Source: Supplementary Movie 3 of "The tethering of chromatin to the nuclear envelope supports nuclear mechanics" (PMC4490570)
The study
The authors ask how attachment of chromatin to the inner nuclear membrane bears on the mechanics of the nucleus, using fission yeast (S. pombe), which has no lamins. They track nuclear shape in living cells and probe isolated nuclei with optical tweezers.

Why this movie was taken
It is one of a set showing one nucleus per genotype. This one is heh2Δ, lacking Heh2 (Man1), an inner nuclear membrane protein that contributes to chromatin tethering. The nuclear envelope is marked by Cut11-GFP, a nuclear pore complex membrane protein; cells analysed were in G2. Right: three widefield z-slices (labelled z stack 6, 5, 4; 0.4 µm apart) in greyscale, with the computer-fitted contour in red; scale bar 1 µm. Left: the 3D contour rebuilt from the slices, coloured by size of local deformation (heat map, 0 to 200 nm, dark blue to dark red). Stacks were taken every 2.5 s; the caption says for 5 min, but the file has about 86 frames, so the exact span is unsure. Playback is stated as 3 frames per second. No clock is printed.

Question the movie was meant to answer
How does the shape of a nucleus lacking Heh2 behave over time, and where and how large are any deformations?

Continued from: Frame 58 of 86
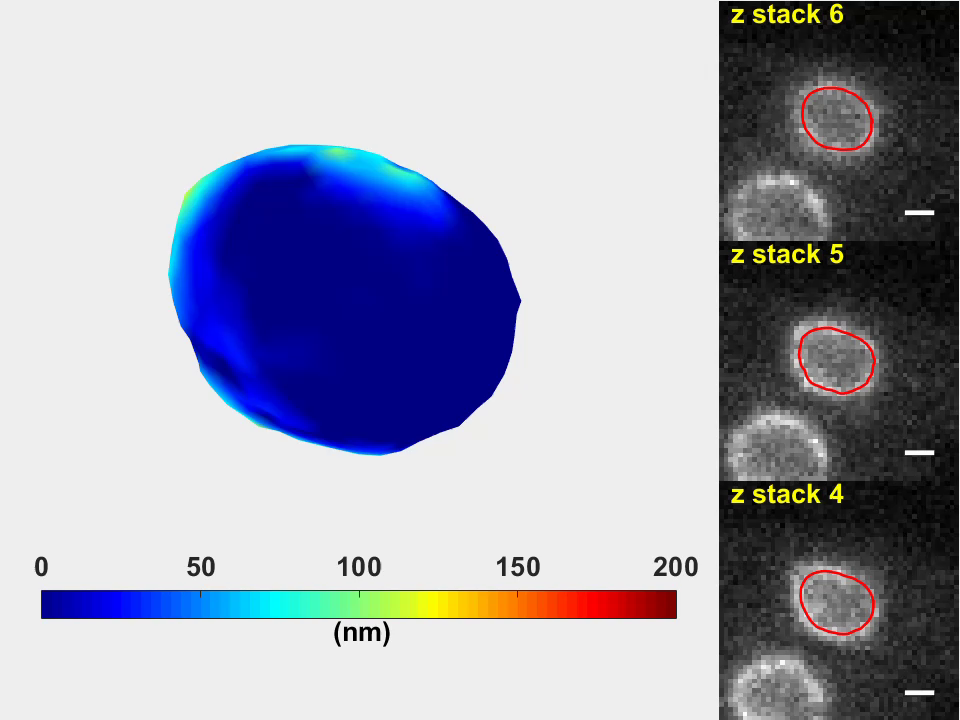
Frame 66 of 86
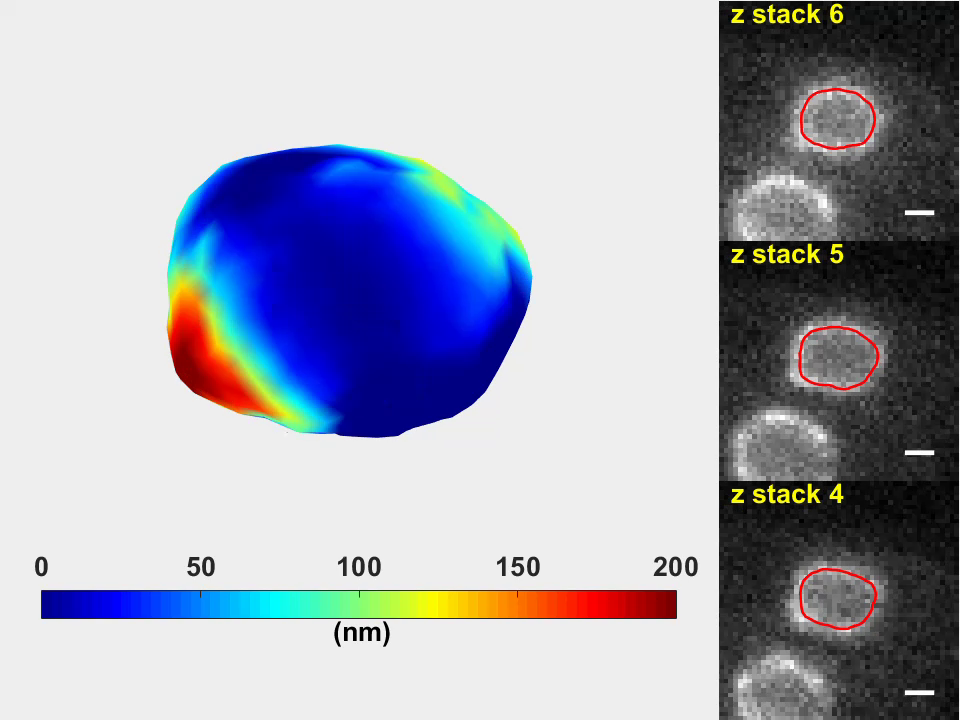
The envelope now yields most strongly at the end nearer the neighbouring nucleus, in the most sustained large deformation so far. At frame 59 the shoulder of that end facing away from the neighbour reaches about 180 nm. By frame 61 the peak has moved to the tip, and from frame 62 it sits at the shoulder facing the neighbour. There it narrows and widens again, reaching the top of the scale (about 200 nm, perhaps clipped) at frames 63 and 66.

Two things are mixed here. From frame 59 to 63 the whole nucleus lies about 70–155 nm toward its near end, while the far end is drawn inside its average position, so displacement inflates the early scores. From frame 63 the Cut11-GFP rim itself shows a corner at the shoulder facing the neighbour, standing about 115 nm beyond the average shape and nearly 200 nm by frame 66. That deformation is therefore outward and at least partly real. An outward pull on poorly tethered envelope, or a push elsewhere that drives the nucleus into this shape, could do it. The long axis has also swung by about 20° since frame 58, and the diagonally opposite shoulder rises to about 110 nm at frame 66, as rotation of an oval would produce, but the corner exceeds what rotation gives. No separate bleb forms, and this shoulder has not yet recovered.

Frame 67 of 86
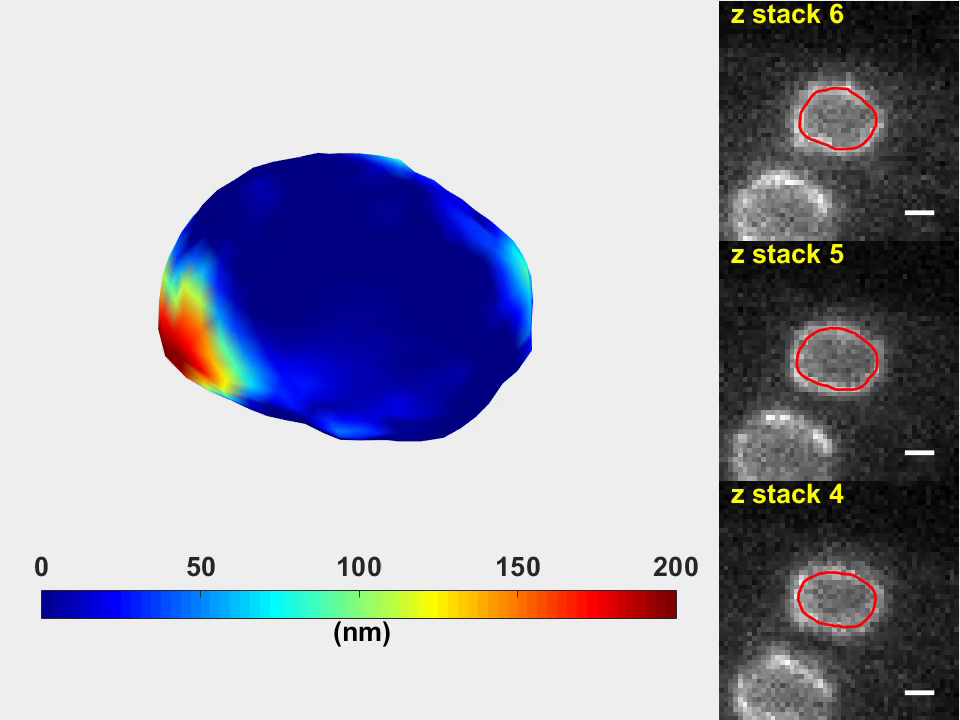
The envelope releases most of its secondary deformation but still holds the large one at the end nearer the neighbouring nucleus. That shoulder remains near 190–200 nm, now over a narrower stretch closer to the tip, so it has stayed strongly deformed for about 12 s since frame 62. Meanwhile the diagonally opposite shoulder drops from about 110 nm to around 40–60 nm, leaving about 75–80 nm at the adjoining tip.

The blunt corner is rounding off as the tip extends by roughly 50–60 nm, giving a smoother oval. A persistent local pull on weakly tethered envelope could hold this end out while the rest springs back, but that is a guess. Elsewhere, parts of the contour move by about 100 nm while scoring near zero: the far end's lower shoulder returns from about 140 nm inside its average position, and the near end's other shoulder sinks below it. The score counts only outward excess, so inward deformation and its recovery go unmarked. The Cut11-GFP rim still shows the corner, about 140 nm out, without a bleb; recovery has only begun at the edges.

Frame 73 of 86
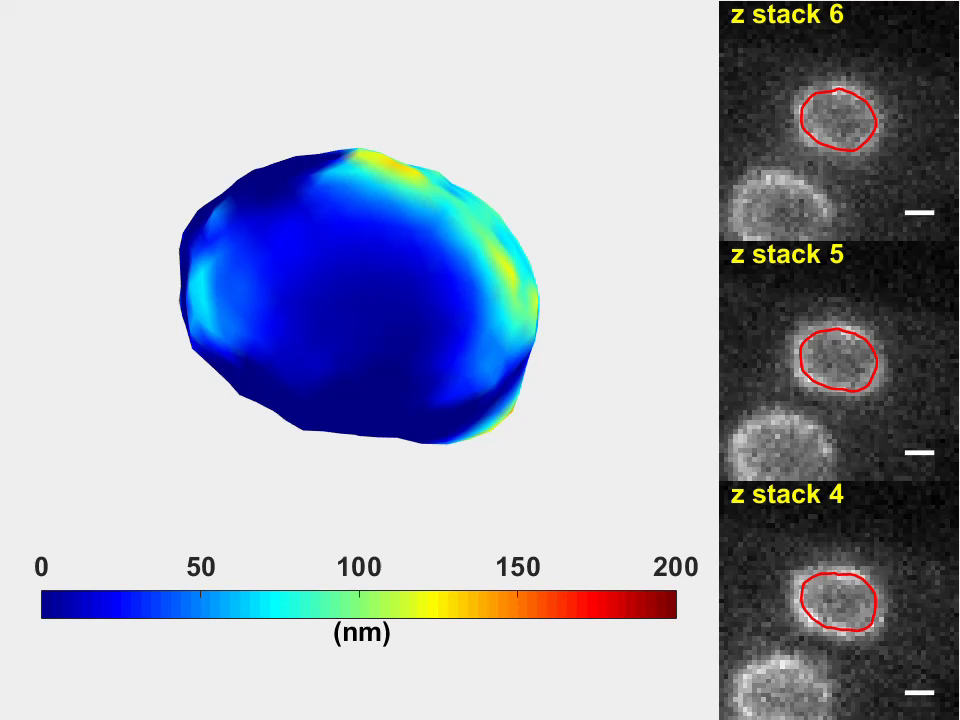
The envelope releases the nucleus's most persistent large deformation, so even this one was reversible without Heh2. The shoulder facing the neighbouring nucleus eases to about 180–190 nm, then 165 nm at frame 69, and drops to about 30–35 nm one step later. It was held for about 17–20 s from frame 62, and by frame 70 its corner has drawn in by roughly 150 nm. Slow easing before abrupt recovery could reflect a weakening pull that then detaches, though no force source is labelled. The site is not quite finished: at frame 71 it rises again to about 110–120 nm, before quietening to about 55 nm by frame 72.

Yielding then moves to the far end. Its shoulder on the neighbour's side reaches about 160–165 nm at frame 71 and eases by frame 72, when the tip still holds about 100 nm; a broad band of about 125–130 nm covers its opposite shoulder and flank at frame 73. From frame 69 to 73 the whole nucleus also moves by about 80–90 nm toward the far end, so displacement contributes to these brief shifts, along with rotation and refitting. The Cut11-GFP rim shows no bleb.

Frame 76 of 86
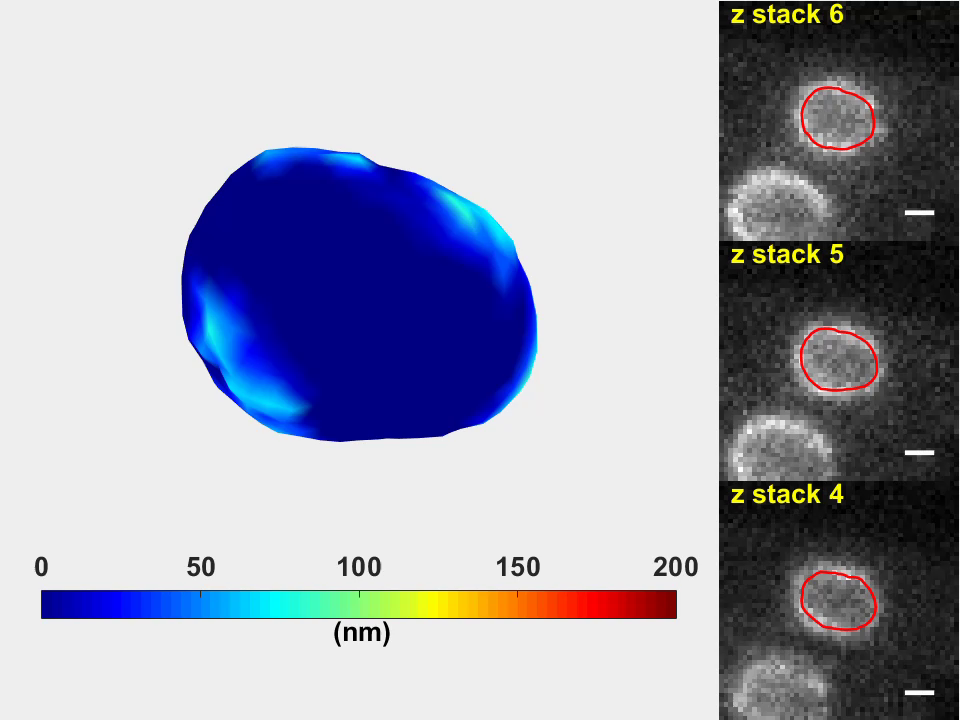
The envelope first concentrates its deformation at the far end, then yields on the opposite side and recovers almost everywhere. The broad band of frame 73 narrows onto the shoulder facing away from the neighbouring nucleus and rises to about 145–150 nm. It eases to roughly 110–120 nm at frame 75, when the flank facing the neighbour reaches about 120–125 nm. One 2.5 s step later both sides are at about 80 nm or less, and most of the surface is near zero.

The flank facing the neighbour has filled out by roughly 90–100 nm and stays fuller even as its score falls, while a shallow flattening remains on the opposite flank. So a low score need not mean the earlier outline has returned. At frame 74 the whole nucleus sits about 95 nm toward the far end of its average position, and by frame 76 it has moved back by about 65 nm, so displacement probably explains much of the rise and fall at that shoulder. A push across the nucleus, perhaps from microtubules, could move poorly tethered envelope this way, but none are labelled. The Cut11-GFP rim remains without a bleb, which again fits reversible bending.

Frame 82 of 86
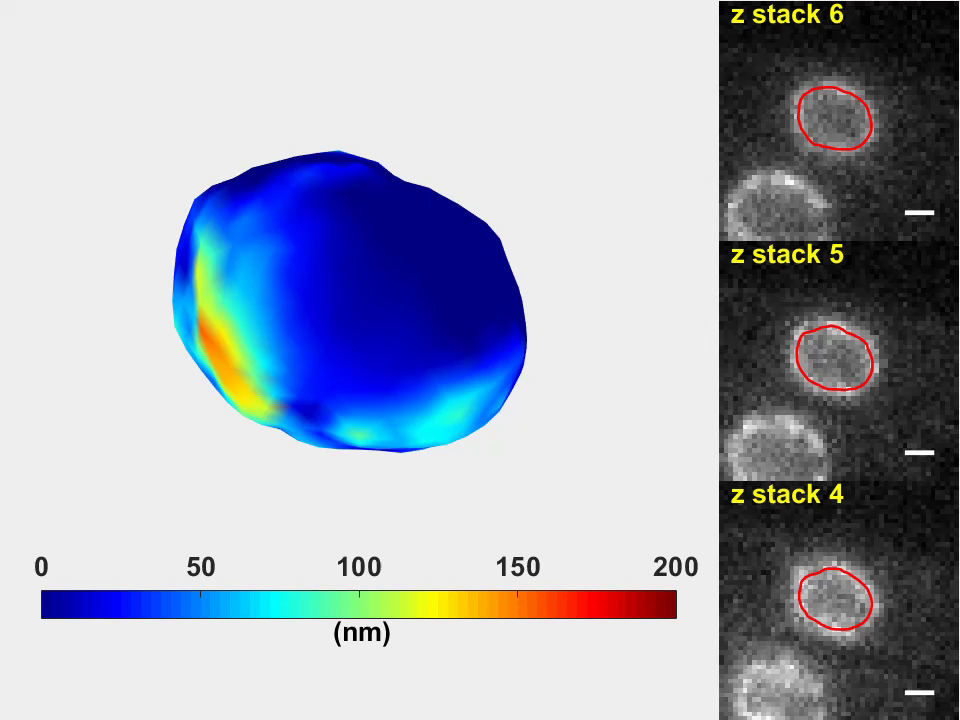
The envelope yields along the flank facing away from the neighbouring nucleus, recovers, and then yields on the side facing it. At frame 78 the first flank reaches about 165 nm in a broad band, and its shallow flattening rounds out. The peak then passes to the adjoining shoulder at the near end (about 145 nm) and eases to about 105–110 nm. By frame 81 most of the surface is quiet and a shallow dip has begun to return, but edge patches near 95 nm remain and that flank still lies about 50–70 nm outside its average position. At frame 82 it falls back by about 70–115 nm and flattens, while the side facing the neighbour reaches about 150 nm, with a weaker patch of about 80 nm toward the far end.

A flank that rounds out and flattens again within about 10 s could reflect a fluctuating load on compliant envelope, with microtubules a plausible but unseen source. However, the whole nucleus does much the same: it sits about 70 nm toward that flank at frame 78, moves about 70 nm toward its near end at frame 79, and steps about 100 nm toward the neighbour's side at frame 82, where the Cut11-GFP rim moves by almost as much. Displacement therefore explains much of the exchange between the two sides. The rim shows no bleb; the latest deformation has yet to recover.

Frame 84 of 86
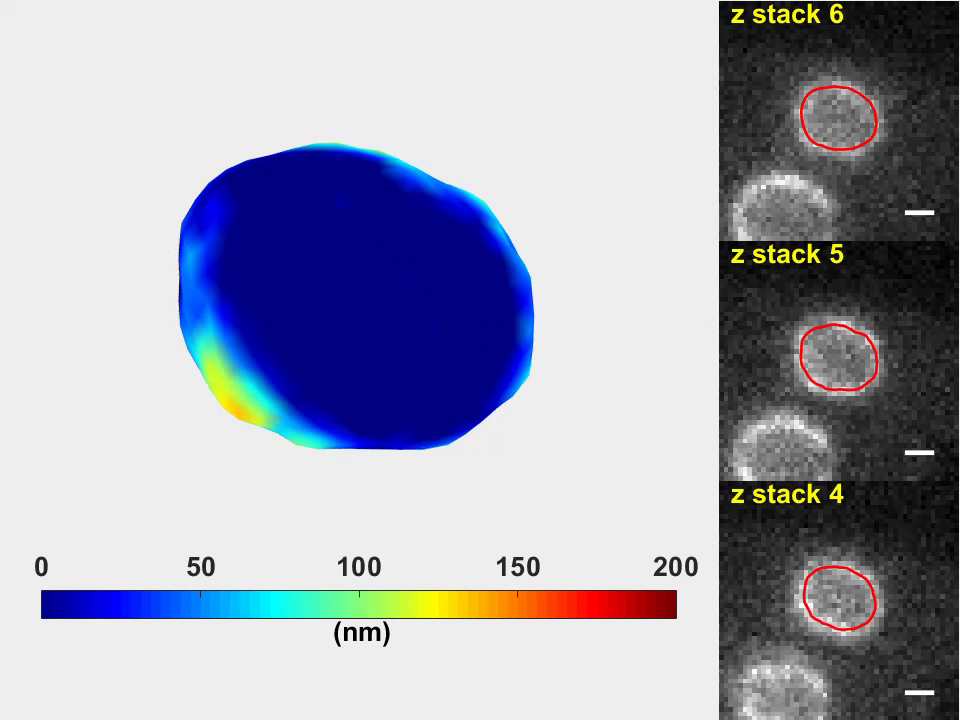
The envelope keeps yielding on the side facing the neighbouring nucleus, then starts to recover. One 2.5 s step after frame 82 the peak rises to about 165–170 nm and moves a little along that side. A band of about 90–120 nm also spreads around the near end, while the weaker patch toward the far end disappears. By frame 84 only a narrow patch of about 135–140 nm remains, most of the surface is near zero, and weak edge patches, mostly about 60–85 nm, appear on the opposite flank.

The shallow notch beside the deformed region smooths out as the near end rounds, and the Cut11-GFP rim itself stands about 90–100 nm out on the deformed side, so some real reshaping is likely, perhaps a fading pull on poorly tethered envelope. The fitted nucleus is also at its largest here, about 5–6% greater in area than at frame 82, which lifts scores on several sides at once; the rim grows much less, so part of this is the fit. Both nuclei jump together in the slices at frame 83, but the reconstructed nucleus moves only about 30 nm, so the jump comes from the image framing rather than a force. The rim shows no bleb; this site has been raised for about 5 s and has not fully recovered.

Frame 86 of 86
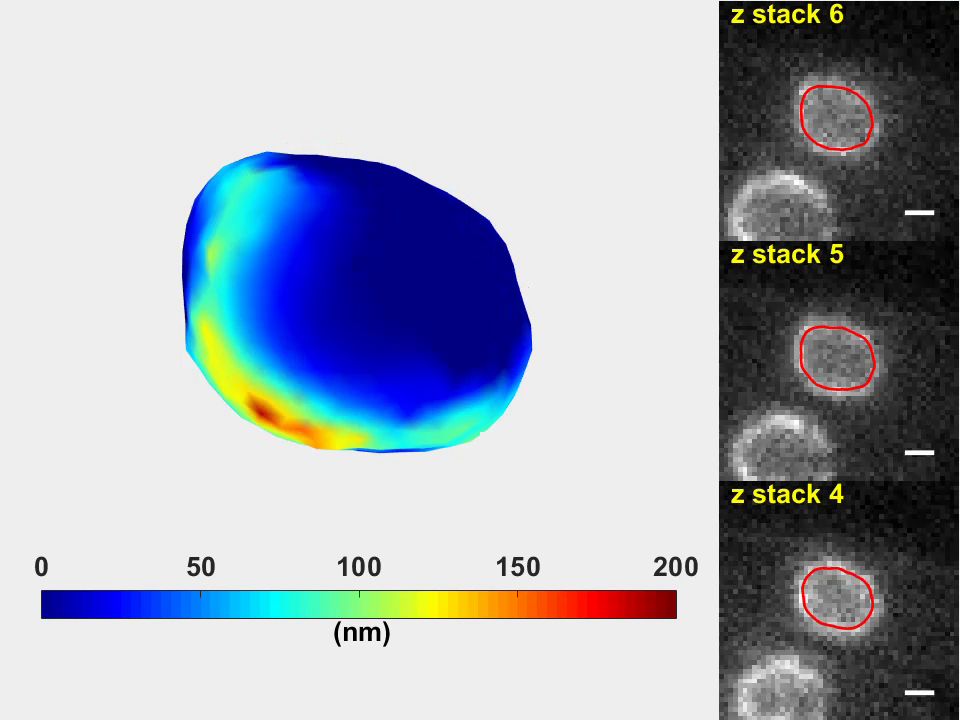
The recovery that seemed to begin at frame 84 does not last: the envelope scores higher again on the side facing the neighbouring nucleus, and the movie ends before it recovers. The peak rises to about 160 nm and then roughly 190–200 nm, while a broader, weaker band (mostly 70–120 nm) spreads around the near end and toward the far end. Edge patches on the opposite side fall to near zero. This site has now stayed raised for about 10 s.

The score marks outward excess only, so the raised side has not been pushed in. It is the opposite flank that draws in, by roughly 70–90 nm from frame 84 to 86, and the nucleus shifts about 50 nm toward the raised side in the last step. A push on the opposite flank could do both, but displacement and off-plane fitting probably supply much of the final peak, since the mid-plane outline there lies only about 80 nm out.

Across the movie, the Cut11-GFP rim shows no bleb, and earlier deformations came and went, at changing sites. Compliant envelope that recovers its shape fits this. In the paper's wild-type movie, however, one site also stayed above 100 nm for about 22 s before recovering, so such an event does not by itself show Heh2 loss.

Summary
Without lamins, the fission yeast nucleus relies on its membranes, chromatin and the links between them to hold its shape; here the Heh2 contribution is missing. Assuming 2.5 s per frame, the movie spans about 3.5 min. The nucleus starts as a compact oval, mostly 0–30 nm deformed, with one flank at 80–90 nm. Its envelope then moves outward locally and recovers repeatedly. Early patches reach 110–145 nm and usually fade within seconds. From about 68 to 88 s, deformation stays on one side while moving along it, peaking near 170–185 nm at 75 s. At 115 s the far end is drawn out to about 180 nm, and at 120 s its shoulder scores 190–200 nm for one time point. The longest localised deformation, a corner at the end nearer the neighbouring nucleus, lasts from about 152 to 170 s, releases, and briefly returns at 175 s. A final deformation facing the neighbour appears at 202 s and is still near 190–200 nm at the end. The Cut11-GFP rim shows no bleb. Microtubules may supply the force, but none are labelled.

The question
The movie answers partly. The surface fluctuates on a scale of seconds, with peaks commonly 100–170 nm and occasionally near 200 nm, where the scale may clip. Sites include both ends, their shoulders and both flanks, most often the ends. The heat map counts only outward excess over the nucleus's average outline, so inward deformation is unmarked and a quiet map is not proof of relaxation. Displacement, rotation and small size changes of the whole nucleus account for roughly 70% of the variation in the reconstructed outline. The frame 31, 49, 78 and 86 peaks owe much to displacement, off-plane fitting or both. The best-supported local deformations are the far end at frame 47 and the near-end corner at frames 63–69: they remain after those motions are removed, and the Cut11-GFP rim shows them too. Most peaks are about one camera pixel (160 nm) or less.

The paper's wild-type movie scores lower: peaks average about 73 nm against 108 nm here, and exceed 100 nm in 15 of 86 frames against 45. It too holds one site above 100 nm for about 22 s, reaching about 170–185 nm. With shared motion removed the contrast shrinks (about 24 against 32 nm root-mean-square). The heh1Δ movie resembles this one, and the triple mutant does not score higher. With one nucleus per genotype, and this one more oval than the wild type, the difference fits a role for Heh2 but cannot prove it.

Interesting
Deformations sometimes travel along the surface, from flank to end (frames 31–33) or shoulder to tip to shoulder (59–62). This could reflect a sliding force or weakly tethered chromatin shifting beneath the membrane. Confidence is low, because the nucleus is displaced and turning at those times. Tracking labelled microtubules, the spindle pole body and a chromatin locus in faster stacks would separate these.

Opposite ends sometimes deform together (frames 20–22, 49, 54). Paired axial loading, or pressure redistributed inside a closed nucleus, could explain this; tilting is a strong alternative. Confidence is low. Correlating end movements with and without microtubule depolymerisation, alongside volume measurement, would test it.

The near-end corner held for about 17 s and then dropped within one step. In other work, envelope fluctuations are more prominent near the spindle pole body, and losing tethers slows recovery (PMC6829894), so this corner might lie near it. Confidence is low, since the wild-type nucleus also holds a long deformation. Marking the spindle pole body and comparing recovery times over many nuclei would check it.

